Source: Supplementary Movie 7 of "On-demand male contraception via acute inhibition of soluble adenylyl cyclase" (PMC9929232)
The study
SAC is a bicarbonate-regulated enzyme that makes cAMP in sperm. The authors give male mice a single dose of a small-molecule sAC inhibitor, TDI-11861, and examine sperm function and mating.

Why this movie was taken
It examines ejaculated sperm, not sperm taken from the epididymis. C57BL/6J males were injected (i.p.) with vehicle (left panel) or 50 mg/kg TDI-11861 (right panel, blue border) and mated with receptive females. Sperm were recovered from the uterus one hour after copulation, about 2 h after injection, by swim-out in TYH buffer, and recorded at 37 °C without further dilution on a computer-assisted sperm analysis (CASA) system. Uterine cells may also be present. Cells appear bright on black; no fluorescent marker is described for this assay. Small coloured marks are probably CASA tracks; the paper's code is green motile, turquoise progressive, purple hyperactivated, pink slow, red static, yellow not counted (late entry). CASA settings were 30 frames at 60 Hz; playback speed is not stated, and many frames are repeats. No clock or scale bar is visible.

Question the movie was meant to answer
How do ejaculated sperm recovered from the uterus move when the male received vehicle or TDI-11861?

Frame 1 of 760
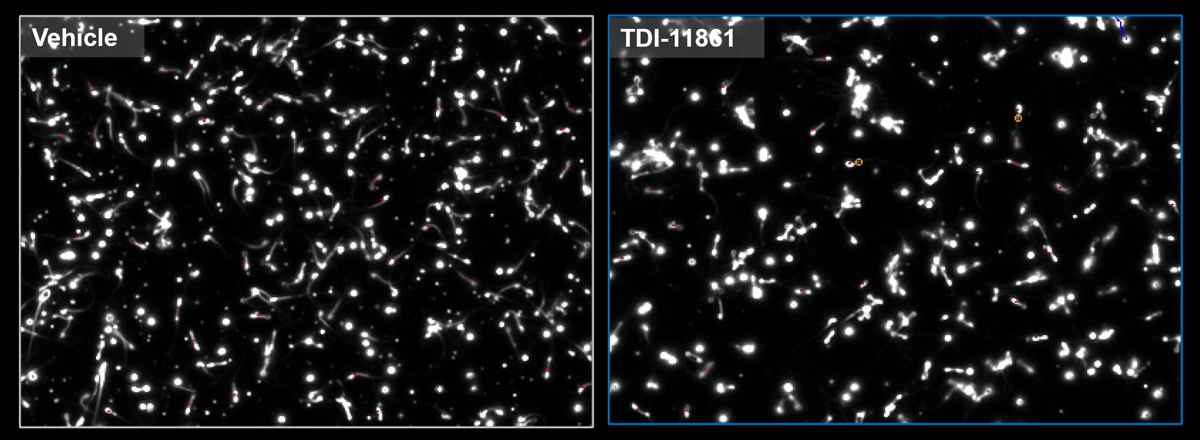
These are mouse sperm that have been ejaculated, mixed with seminal fluid and recovered from the uterus. Each has a head, a mitochondria-packed midpiece and a long flagellum, in which dynein motors slide microtubules to produce bending. At ejaculation, sperm normally meet bicarbonate, which stimulates sAC. The resulting cAMP activates protein kinase A, raising beat frequency and supporting capacitation. The experiment asks whether inhibitor given to the male still holds this switch off after sperm have entered the female, where dilution could let the drug leave the enzyme; on purified sAC at 37 °C, TDI-11861 stays bound for only about six and a half minutes on average (PMC9554468).

In the vehicle sample, many sperm lie singly with long, curved flagella, some arcing in ways that fit a beat in progress, though one frame cannot separate a bending tail from a stiffly curved one. In the TDI-11861 sample, sperm lie more in clumps and fewer extended tails are visible; this could reflect weaker beating, but also sticking, uneven recovery or focus. CASA marks sit on some cells in both samples, but a mark in a single image does not show whether its cell is moving. The many round bodies without tails are probably uterine cells, perhaps leukocytes, plus detached heads or droplets. Both males delivered sperm to the uterus; whether those sperm swim must come from later frames.

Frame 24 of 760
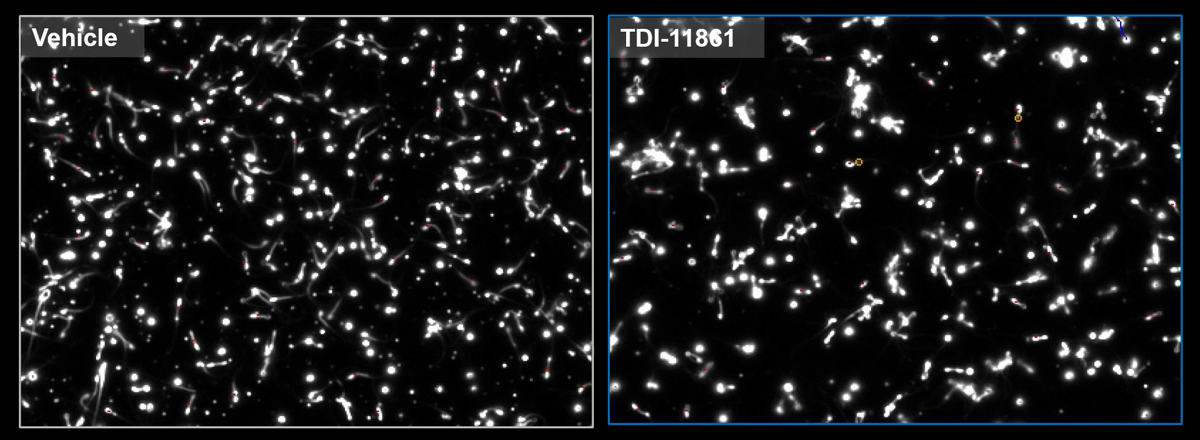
Ejaculated sperm from the vehicle male are actively swimming. Between the matching first and last images, many heads change position and their tails bend, straighten and bend the other way, while the round, probably uterine, cells stay in place, which argues against simple fluid drift. Dynein-driven sliding is therefore powering beats, as expected if bicarbonate-stimulated sAC supplies cAMP to protein kinase A, though cAMP is not measured here.

TDI-11861 sperm are not paralysed. Many, singly and in clumps, swing the head and midpiece from side to side by about as much per image as vehicle cells do, yet they sweep fans around nearly fixed points instead of leaving them. What is lost is mainly progress rather than beating itself. Ejaculated sperm lacking sAC likewise make vibratory movements without swimming (PMC10160483), so residual inhibitor on sAC an hour after mating is the likely cause; attachment at the tail or within clumps could also hold beating cells in place.

The current frame repeats the first because the short recording has looped, not because sperm returned.

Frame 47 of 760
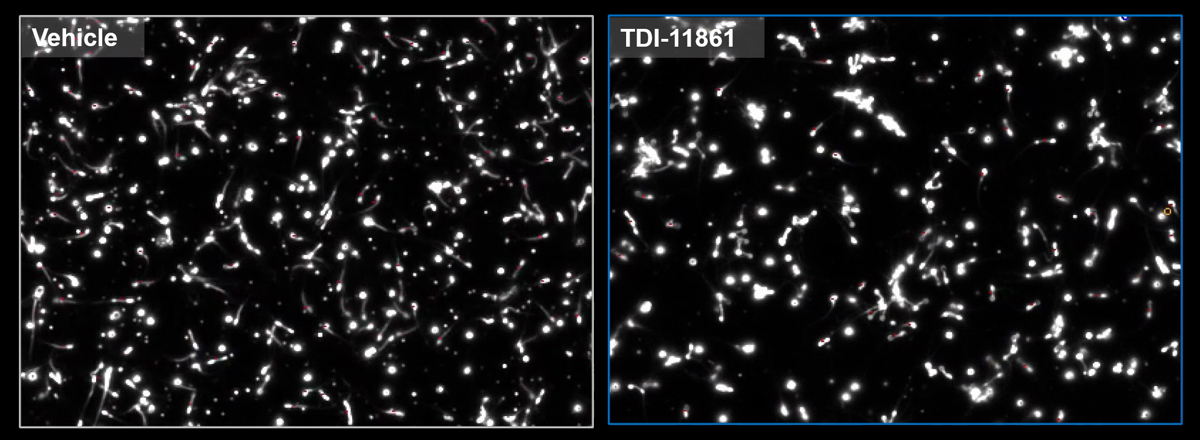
The vehicle sperm again swim through this stretch, a second pass of the same short recording rather than a test of endurance. Singly lying cells travel out of their earlier positions while their flagella sweep between left and right curves, and the round, probably uterine, cells next to them stay fixed. Some tails appear doubled, perhaps because a beat swings between its extremes within one exposure, though two sperm lying side by side could look the same. Not every vehicle cell progresses: a few are held at a clump, and at least one single head barely shifts for much of the interval.

Most TDI-11861 sperm stay within a few head lengths of where they were, but they keep moving there: heads and midpieces rock through wide angles. A few singles creep slowly as they rock, and one clump opens into an elongated row, its members waving, while the round cells around it stay put. Their own beating probably drives this; sperm lacking sAC likewise vibrate without progressing (PMC10160483). The treated flagella therefore retain a basal beat that gains little ground, and cAMP-dependent hyperactivation cannot be judged from so brief a recording.

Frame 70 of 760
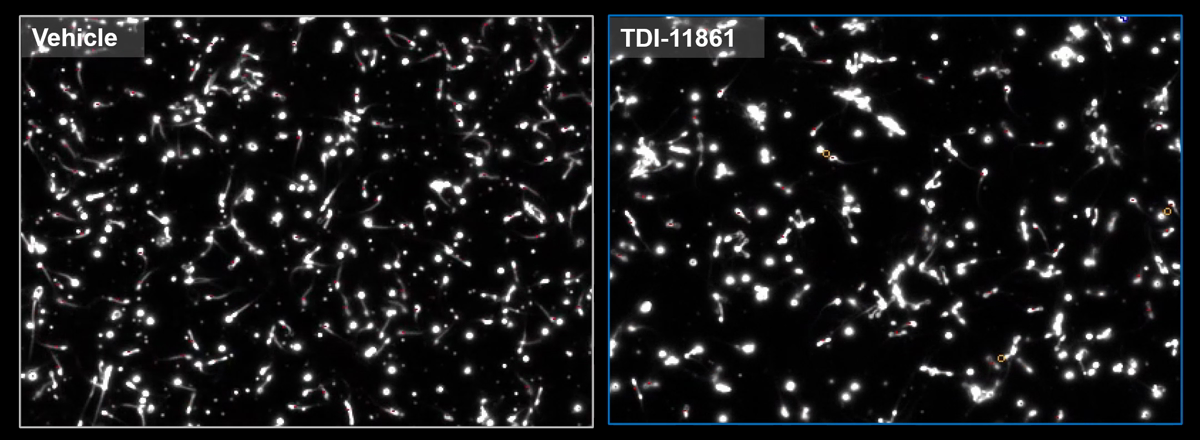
Vehicle sperm swim by bending strongly from side to side. One appears to work its way past a fixed pair of round cells, its tail changing shape at each step, so this bending is moving the cell forward. Nearby, a sperm lying against a round cell and a granular body, perhaps a leukocyte, keeps its head and midpiece almost in place, so contact with uterine cells may hold back some live sperm.

TDI-11861 sperm mostly remain near where they were while their heads and midpieces swing back and forth, so their flagella are working without carrying them away. The same clump again goes from compact to elongated, which shows that this stretch largely replays one short recording and ends close to its earlier phase. If the stated CASA settings apply, both samples were observed for only about half a second. The contrast, progress against beating in place, still fits low cAMP–protein kinase A signalling in the treated sperm, but it cannot show whether they recover, and clumping may also restrain them.

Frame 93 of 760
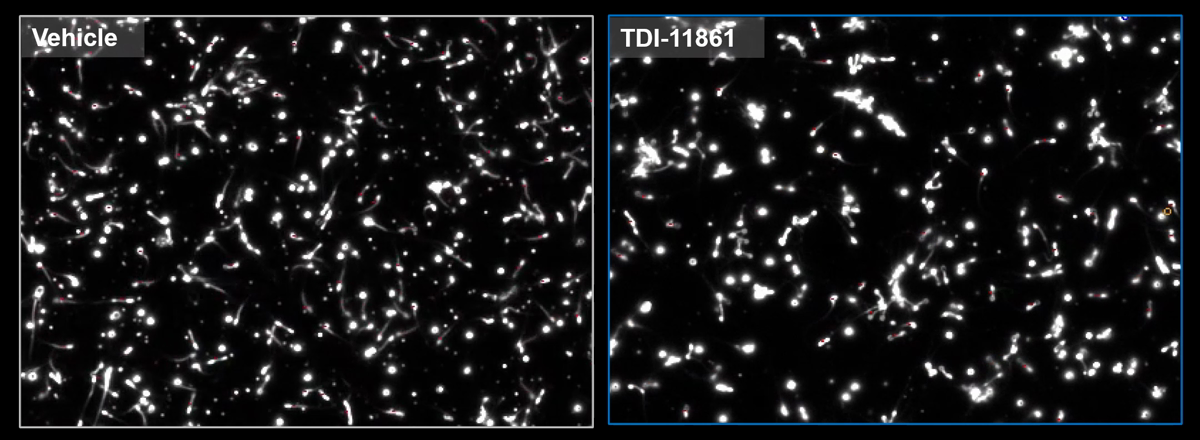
Vehicle sperm swim freely among the uterine cells, with flagella bending fast enough to carry them away from close contacts. One appears beside the sperm lying on the round cell and granular body, extends away from it, then separates, while the resting sperm keeps its place and straight outline. That weakens my earlier suggestion that contact was holding back a live cell: this sperm shows no clear beat and may simply be immotile or stuck, whereas its neighbour gets past the same cells.

TDI-11861 sperm still gain little ground, whether alone or clumped, although most rock visibly. The familiar clump opens from a compact shape into a row. Treated sperm that lie alone also swing their heads without travelling far, so clumping cannot explain the whole deficit, though a tail stuck to the glass could pin a lone cell too. A beat too weak or poorly coordinated to propel the cell, because sAC-derived cAMP is low, remains the likelier cause, though cAMP was not measured here. Both samples return near their earlier arrangement because the recording repeats, so this interval adds detail rather than evidence of persistence or recovery.

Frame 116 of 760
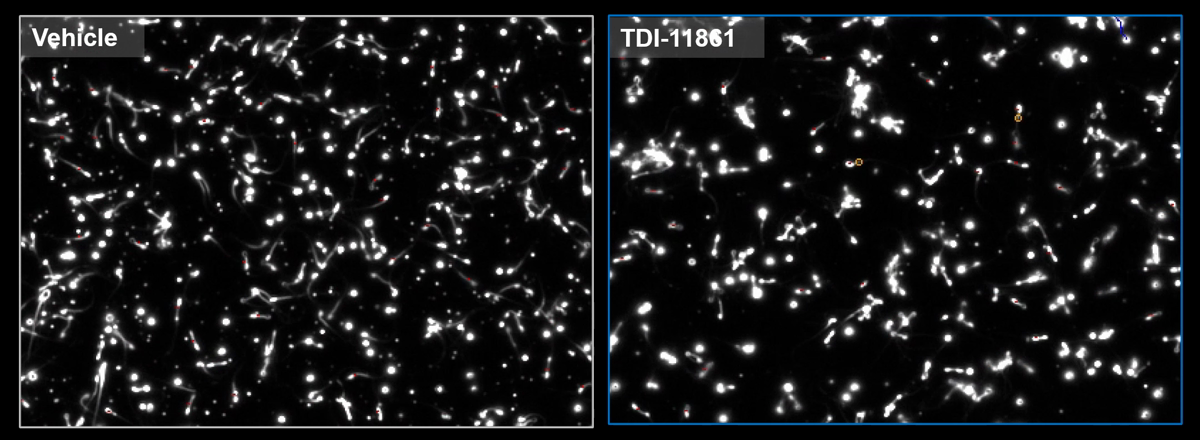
Vehicle sperm turn flagellar bending into head-first travel. One comes up from below the fixed pair of round, probably uterine, cells, slips past them and continues beyond, head leading and tail trailing, often looking doubled as it swings between bends. The round cells keep their places, so the sperm drives itself rather than drifting. This fits dynein working under intact cAMP–protein kinase A signalling, although whether it is hyperactivated cannot be judged from this.

In the TDI-11861 sample, most sperm beat without leaving their neighbourhoods, their heads tracing fans or small zigzags. A couple of single cells creep forward as they rock, covering much less distance than that vehicle swimmer, and one clump loosens into a row. Many treated flagella therefore still generate force but produce little progress, consistent with a low-cAMP state. The clump opens only once; its return to a compact shape is the recording restarting, so the cells are not cycling.

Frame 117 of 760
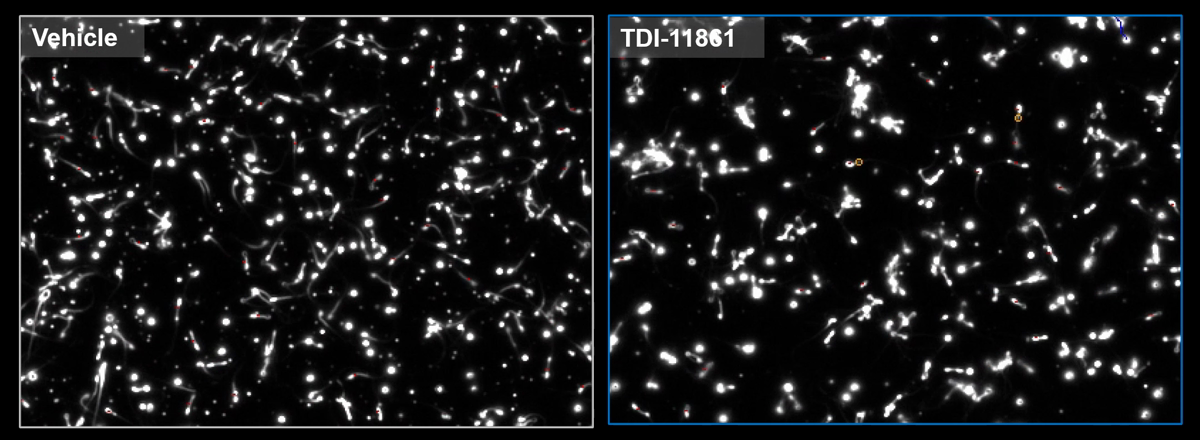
Neither sample visibly changes over this interval. The vehicle sperm keep the same head positions and tail bends, including the cell with a doubled tail, and the TDI-11861 sperm and clumps are equally unchanged. Because even the cells seen swimming earlier are frozen mid-bend, this is almost certainly a repeated image rather than a pause in beating, as it is unlikely that dynein would stop in every flagellum at once. The interval therefore says nothing new about cAMP-driven motility in vehicle sperm, and the stillness of treated sperm here should not be counted as further evidence of sAC inhibition.

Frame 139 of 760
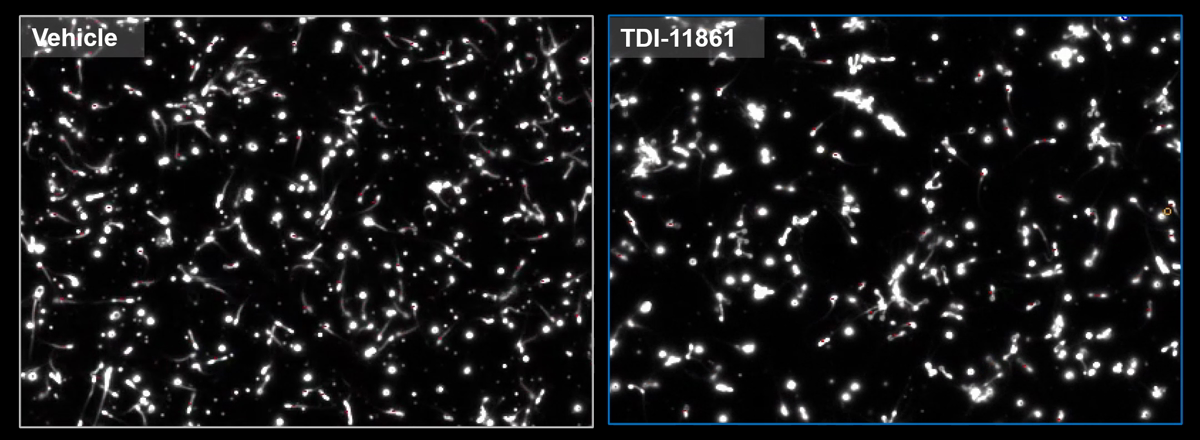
Vehicle sperm again convert flagellar bending into travel, so the stillness at frame 117 was indeed a held image, not a pause in dynein activity. The sperm with the doubled tail passes the fixed pair of round cells, and the one beside the granular body pulls free while its straight neighbour stays. Several vehicle swimmers also converge, ending in a crowded group with crossing tails. They may be sticking to one another or only crossing paths, but swimming cells plainly also gather, so crowding by itself is not a sign of a blocked flagellum.

TDI-11861 sperm, including isolated ones, move again too, but mostly on the spot: heads and midpieces swing to and fro, a few singles gain a little ground, and the familiar clump opens into a row. That is what a basal beat without effective propulsion looks like, as expected if residual inhibitor keeps cAMP low. This is another pass through the same brief recording, so it adds no independent evidence about how long the block lasts.

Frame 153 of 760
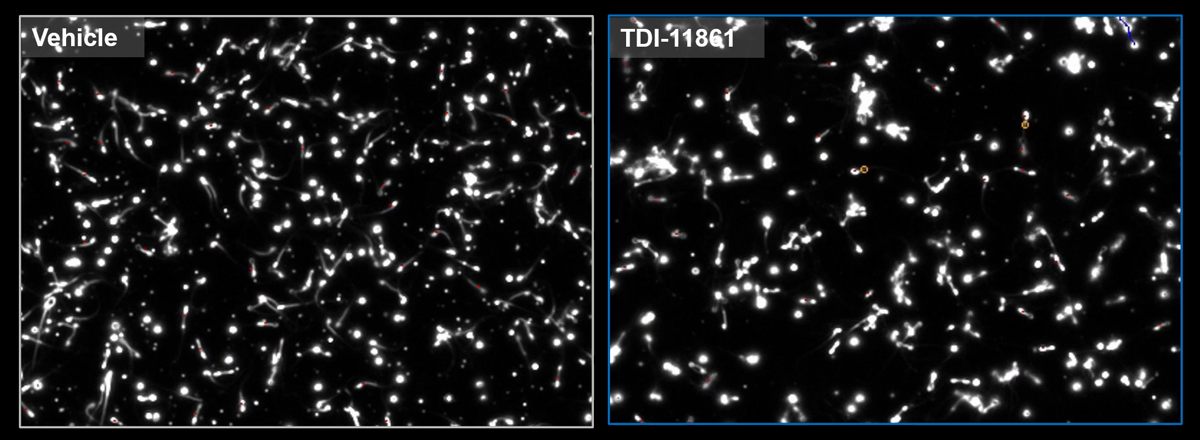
Vehicle sperm keep generating strong bends, and this stretch separates free swimmers from cells that beat without getting far. Beside a pair of fixed round cells, several sperm swing through sharp curves, change partners and briefly lie side by side, so these contacts look loose rather than lasting adhesion. Another sperm flexes its tail while its head stays almost in place, probably because it is stuck to the glass, whereas one nearby holds the same shape and place throughout and may be immotile. Position alone therefore underestimates dynein activity in this sample.

The same caution applies to TDI-11861 sperm: most, single or clumped, stay put, but many wave the head and midpiece in place, so unchanged position does not mean a silent flagellum. A track marked hyperactivated lies near the field edge, yet it ends on a round body that does not move, beside a pair of waving sperm; the tracker probably joined these into one path, so it is not evidence of a treated sperm swimming freely. The loosened clump is compact again and the crowded vehicle group is gone because the recording has restarted, not because cells regrouped or dispersed.

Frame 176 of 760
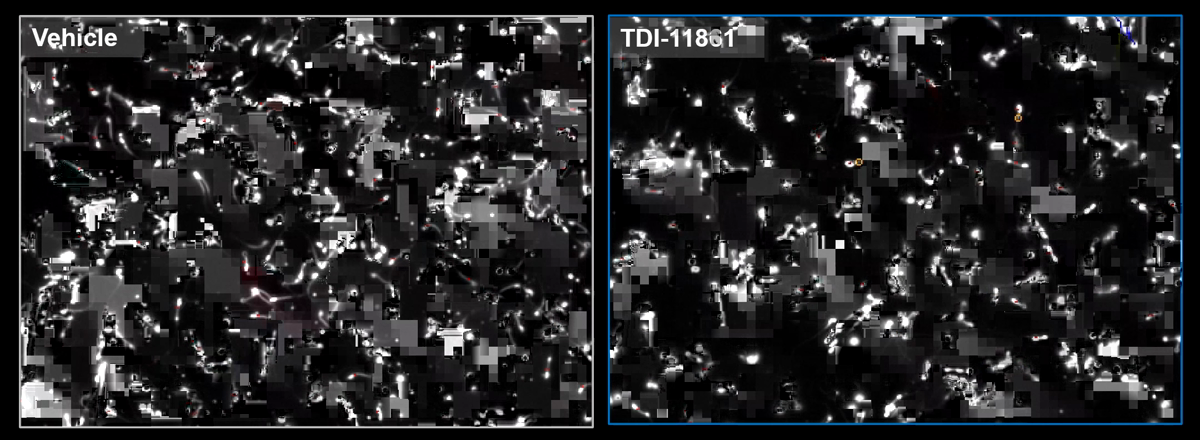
Sperm behaviour is largely unreadable here, because image decoding has broken up over both samples; the grey blocks and ragged bright patches are not cells clumping, lysing or being destroyed. Where vehicle sperm can still be made out, heads and curved tails change place from moment to moment, which is compatible with continued dynein-driven swimming, but no single cell can be followed safely and beat shape cannot be read.

In the TDI-11861 sample, two isolated sperm with late-entry marks appear to shift only a short way, then lie close to where they began as the recording probably restarts. That fits the creeping described before, but the whole picture is also displaced by about a head length for most of this stretch, so this interval cannot establish it. The treated panel's apparently lighter damage should not be taken as a measure of motility, since cell density also affects it. The track near the field edge persists through the damage partly as a leftover of earlier images, so it does not show a cell swimming.

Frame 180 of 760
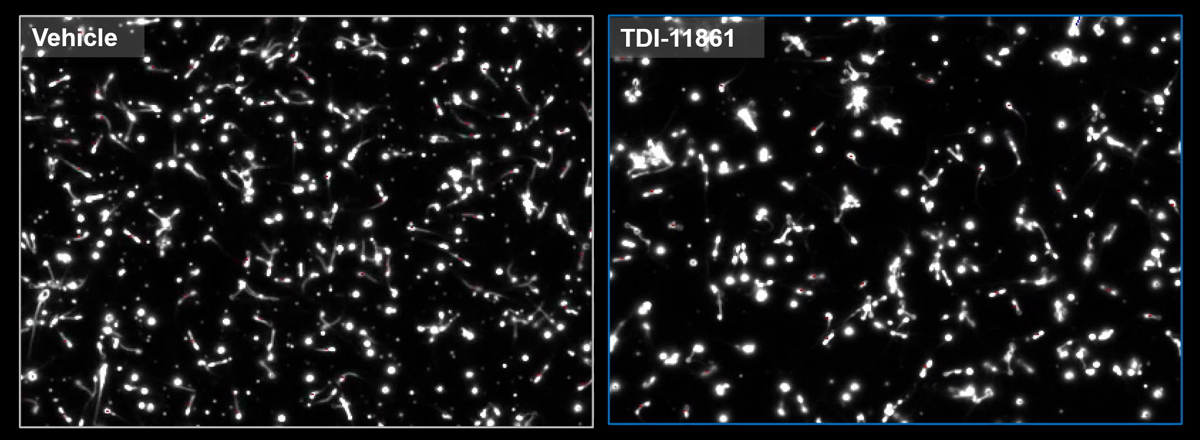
Vehicle sperm are still swimming. One lone cell moves head-first in small, same-direction steps while its tail goes from a curved arc to nearly straight, as expected when dynein-driven bends push a cell forward. Around it, many slender flagella are bent in different shapes. With decoding restored, sperm and round, probably uterine, cells are intact in both samples, so the earlier breakup was not lysis.

Treated sperm have recognizable heads, midpieces and some extended tails, so their failure to progress reflects how they beat rather than obvious loss of the flagellum. Even over these few images, isolated treated sperm tilt their heads and midpieces from one side to the other, while gaining almost no ground. The hyperactivated mark near the field edge is partly left over in the damaged images and then vanishes, leaving an unmoving round body where it ended; no treated sperm is seen leaving along it.

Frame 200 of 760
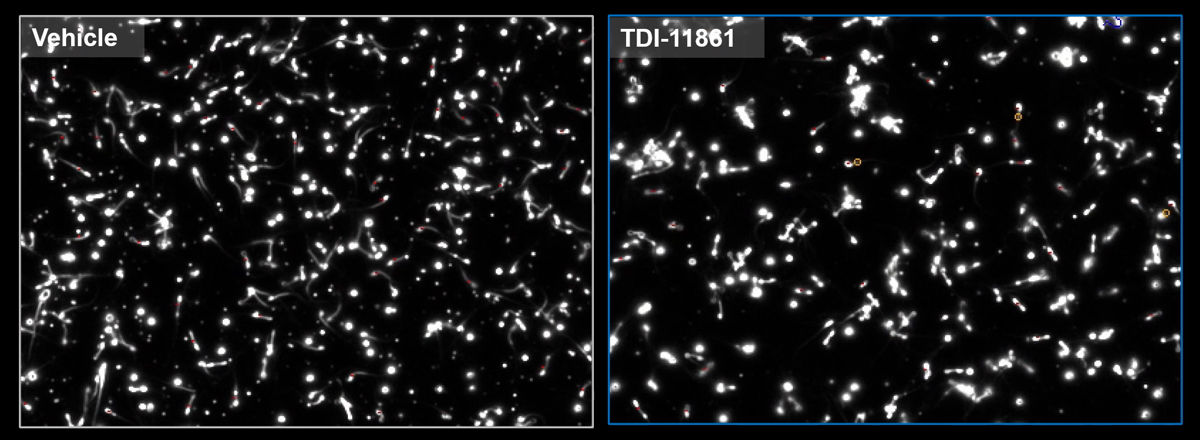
Vehicle sperm again show flagellar bending converted into travel. The swimmer beside the fixed pair of round cells passes them head-first, and the one at the granular body works free while its straight neighbour stays. Later, swimmers crowd together with crossing tails, and some tails arc into wide curves. Intact cAMP–protein kinase A signalling would support such bending. The swimmer's return below the pair is the recording restarting, so this is no new evidence of persistence.

TDI-11861 sperm and clumps stay in their neighbourhoods but rock repeatedly, isolated cells swinging the head from side to side while creeping a head length or so. A basal beat at low cAMP would explain this, and a tail stuck to the glass could explain why some heads only pivot.

The hyperactivated mark near the field edge comes and goes, each time on or beside a round body that stays still. Close to it, a pair of treated sperm swings and extends into the field without a cell crossing along the marked path. The mark is therefore better read as a tracking error than as a treated sperm swimming out of view.

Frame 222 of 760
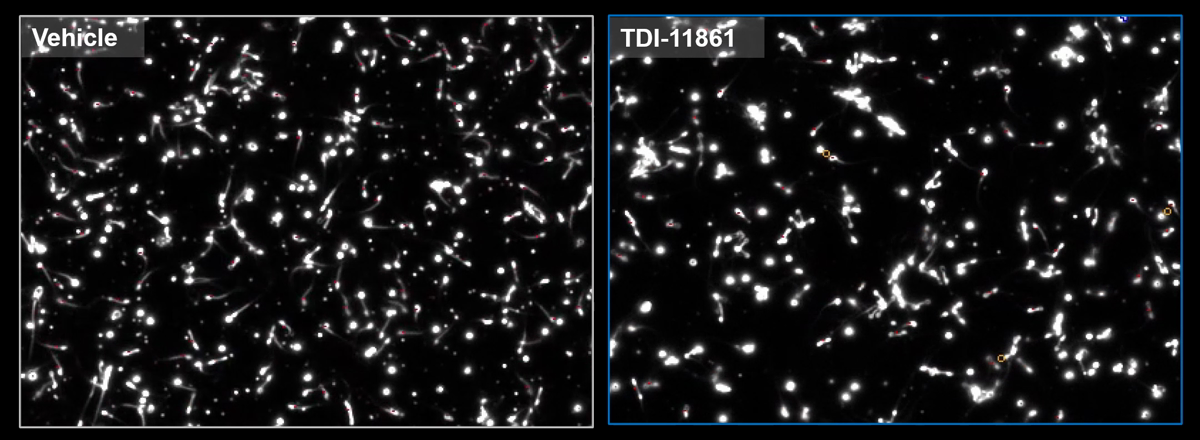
Vehicle sperm keep swimming: the now-familiar cells pass the fixed pair and leave the granular body, while several others draw into a tangled group whose tails still change shape, so crowded sperm can remain active. One vehicle mark is coded hyperactivated, the wide, asymmetric beat that elsewhere needs CatSper calcium entry and is supported by sAC–cAMP signalling. It appears only momentarily, and lies across sperm that keep almost the same place and outline throughout, so it probably joins neighbouring cells and is not evidence of a hyperactivated beat. In other work, mouse sperm recovered from the uterus showed only slight further hyperactivation when given bicarbonate and albumin (PMC10160483).

TDI-11861 sperm mostly beat on the spot. One isolated cell rocks its head from side to side and moves steadily in one direction by a couple of head lengths while nearby round cells stay put, so a weakly propulsive beat is likelier than drift. The familiar clump opens into a row.

The mark near the treated field edge again sits on a round body that does not move, so it shows neither an exit nor an entry.

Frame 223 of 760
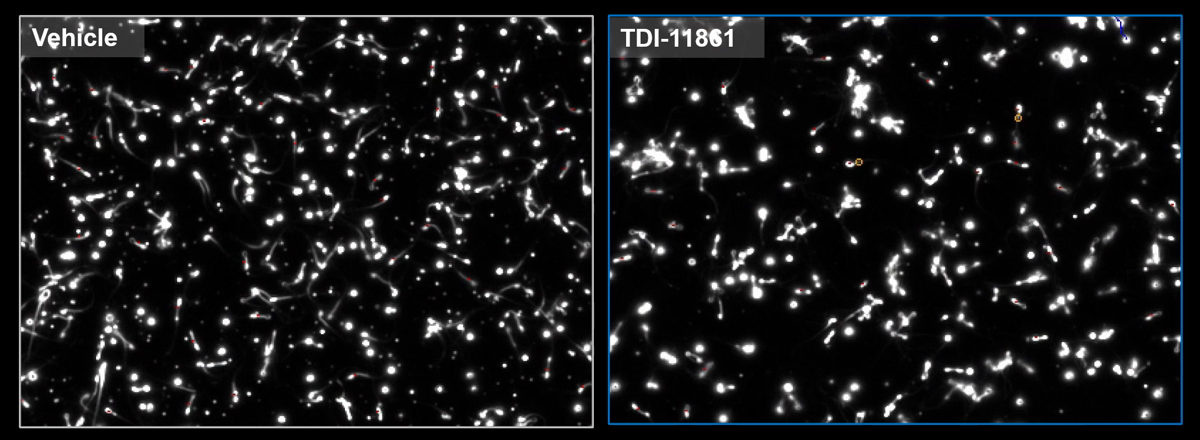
This step is another restart of the brief recording, because no real swim could relocate nearly every vehicle sperm at once. It does place the recording's end beside its start and so shows net displacement. In the vehicle sample, most single sperm cannot be matched across the jump and tail curves differ throughout, while most round, probably uterine, cells stay within about their own width. The swimmer is back at the granular body, and its straight neighbour is in the same place, which supports calling that neighbour stuck or immotile.

TDI-11861 sperm also differ across the jump, but locally: heads and midpieces lie at new angles, usually within a few head lengths of where they began, and the row is compact again. So the treated cells have beaten through the whole recording and ended up nearly where they started. The creeping isolated cell resets by only a couple of head lengths, its whole gain over the recording. That fits a beat with little propulsion under low cAMP, though cAMP is unmeasured. The mark near the field edge changes shape at the restart while the round body beneath it stays still.

